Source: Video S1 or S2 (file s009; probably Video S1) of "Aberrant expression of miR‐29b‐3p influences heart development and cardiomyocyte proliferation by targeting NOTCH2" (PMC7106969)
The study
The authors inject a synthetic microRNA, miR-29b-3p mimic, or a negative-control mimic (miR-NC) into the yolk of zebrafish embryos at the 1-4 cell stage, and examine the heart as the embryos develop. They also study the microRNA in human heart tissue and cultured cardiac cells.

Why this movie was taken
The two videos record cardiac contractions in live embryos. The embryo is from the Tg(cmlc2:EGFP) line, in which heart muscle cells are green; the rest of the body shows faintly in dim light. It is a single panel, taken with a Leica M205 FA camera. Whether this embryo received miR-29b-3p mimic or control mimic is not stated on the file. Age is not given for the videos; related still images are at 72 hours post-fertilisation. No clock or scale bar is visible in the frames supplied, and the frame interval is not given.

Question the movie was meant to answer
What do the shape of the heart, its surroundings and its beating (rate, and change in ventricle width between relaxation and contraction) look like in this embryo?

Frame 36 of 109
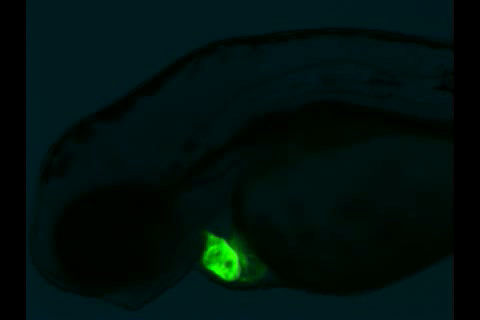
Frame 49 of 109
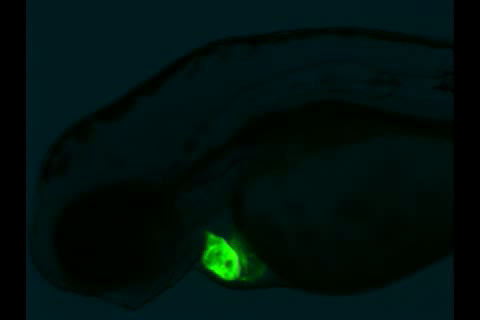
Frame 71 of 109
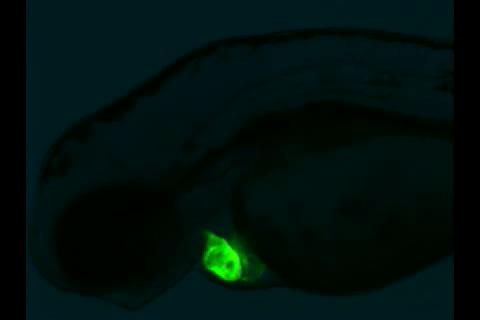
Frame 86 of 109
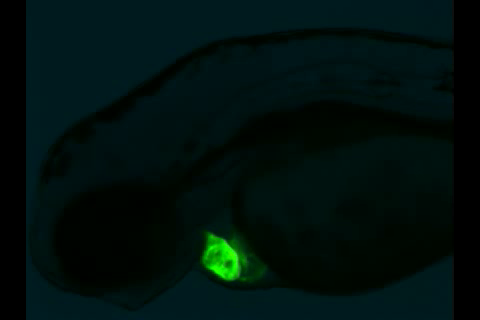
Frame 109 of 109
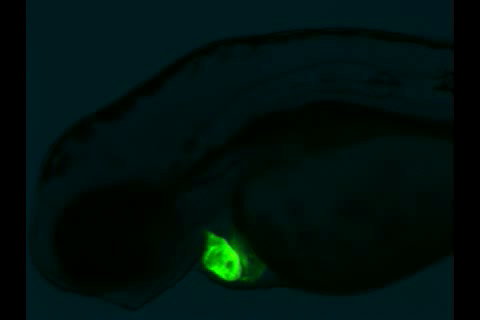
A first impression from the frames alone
Ventricle narrows in two steps, and the late basal flattening may be passive pressing by the filling atrium. Seen: the ventricle first shortens along its oblique axis while its base stays rounded (93 to 96 and 99). The base then flattens into a straight-edged wedge (102). The same order appears at 44, 47, 49, 53 and at 68, 71, 75, 78. The straight edge coincides with the atrium widening against it. Narrowing occupies roughly three quarters of the cycle and refilling about a quarter. Known: a simple view treats all ventricular narrowing as active systole. Inference: the second step could instead be the swelling atrium pushing in a ventricle that has finished, or nearly finished, contracting inside a tight pericardium. If so, minimum width is not a clean measure of ventricular contraction. Late contraction of basal cardiomyocytes, or rotation of the base, would look similar.

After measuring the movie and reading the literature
Fish ventricle narrows in two steps each beat
In one live zebrafish embryo the pumping chamber first narrows with a rounded back wall and later flattens that wall into a straight edge, in all nine beats that can be followed; the flattening gives about half of the measured width change, and the movie cannot show whether the wall pulls itself flat or is pushed by the filling atrium.

The cause of the late flattening is untested here: it needs basal calcium, pressure, or removal of atrial filling, and the movies hold none of these. What is seen is firm. In 9 of 9 beats that reach the flat state, in one embryo, the ventricle first narrows with a rounded back wall and then flattens. After removal of repeated frames (71 distinct images) the body is still to 0.3 px. Step 1 moves the middle of the atrium-facing wall about 8 px and leaves a bulge of 11.6 px. Step 2 moves the middle another 8 px, removes the bulge (0.6 px), and leaves the upper end slightly outward. The two states separate at four thresholds; the relaxed bulge does not have a stable value. Mid-height width goes 46.4, 38.7, 31.7 px, so shortening reads 17% before and 32% after flattening.

Is the atrium pushing? Evidence is mixed. Against pushing: in 4 of 9 beats the wall is flat while the upper atrium has hardly brightened; in the 4 beats with two flat images, further brightening moves the wall by 1 px or less, twice each way; and within 13 flat images wall position does not track the atrium (rho 0.01). The edge shortens 15% and ventricular area falls. For pushing: in 5 of 9 beats both have changed by the first flat image, and before full brightening a brighter atrium goes with a more inward wall (rho -0.82), though both follow time in the beat. Brightness is only a proxy for atrial size, and there are eight images per beat.

I favour late active contraction at the base with the atrium following (about 55%), because in 3-day larvae the narrowest ventricle trails the calcium peak by only 17 ms (PMC8771564) and because higher atrial pressure should fill, not empty, a relaxed ventricle. Atrial pressing and rotation in projection each get about 20%.

The other movie shows a swollen sac and a tube-like heart, like the mimic embryo in Figure 2F, while this movie is like the control in 2E. It has no clear second step but differs in shape, rhythm and sampling, so it cannot decide.

The source passages, Figures 2 and 5 and the supplements opened give no beat timing or wall shape. Base movement as a large part of systole is known in people (PMC5330030 abstract). What remains is a modest description of this embryo, and a caution that width at the base depends on when in systole it is measured.

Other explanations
1. Passive pressing by the filling atrium in a tight pericardium, about 20%. For: flattening occurs with a large atrium; rho -0.82 before full brightening; 5 of 9 beats show joint change at the first flat image; the roomier heart in the other movie lacks a late step. Against: 4 of 9 beats flatten with little upper-atrial change; further brightening gives no consistent further indentation (4 pairs, 2 each way); projected edge shortens.

2. Rotation or tilt of the base seen in projection, about 20%. For: upper edge moves out while the middle moves in; shortening and area loss in one projection can be mimicked. Against: the far wall moves only about 1.4 px. Cannot be excluded without 3D data and may coexist with contraction.

3. Early atrial contraction loading the base, about 4%. For: the bright upper atrial corner comes just before refilling. Against: 4 of 9 beats are flat before it.

4. Threshold, codec or repeated-frame artefact, about 1%. Against: 4 thresholds, 9 of 9 beats, static body.

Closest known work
Nearest opened: PMC8771564, calcium and ventricular diameter together in 3- and 5-dpf larvae; maximal shortening 17 ms after the calcium peak at 3 dpf; fractional shortening 25.9%. Same stage and whole-chamber question. What is left as new: rounded-then-flat order of the atrium-facing wall and its roughly half share of width change, in one embryo.

PMC2291041 (opened): edge tracking of ventricular wall motion at 2-5 days, close to the atrium at 4-5 days; no two-step basal motion in the passages read.
PMC2773122 (opened): forward and reverse flow across the zebrafish AV canal; bears on immature valves.
PMC3751826 (opened): moving-wall flow model of atrium, canal and ventricle.
PMC10283270, PMC8221393 (opened): light-sheet cell tracking and chamber volumes; could test this; not described in the passages read.
PMC5679653, PMC8558220 (opened): 4D ventricular model; AV-canal biology; no answer in the passages read.
PMC5330030 (not opened, abstract): in people, AV-plane movement accounts for 60% of left and 80% of right ventricular stroke volume: the known kind.

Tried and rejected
My earlier statement that the edge is flat first and the atrium grows later is narrowed: it is clear in 4 of 9 beats only.
Atrial area by threshold and outer atrial edge by background subtraction: dim and inconsistent between zones, not used.
Ellipse fits and low-threshold ventricle masks: took in the outflow tract and lost the relaxed lumen.
Relaxed-state bulge: threshold dependent, dropped.
Basal wall brightness as a sign of shortening: green channel saturates, dropped.
Other movie as a test of pericardial room: its AV edge is mostly steady during contraction, but atrial width there is nearly constant too and the fold mixes beats; it does not separate the hypotheses.

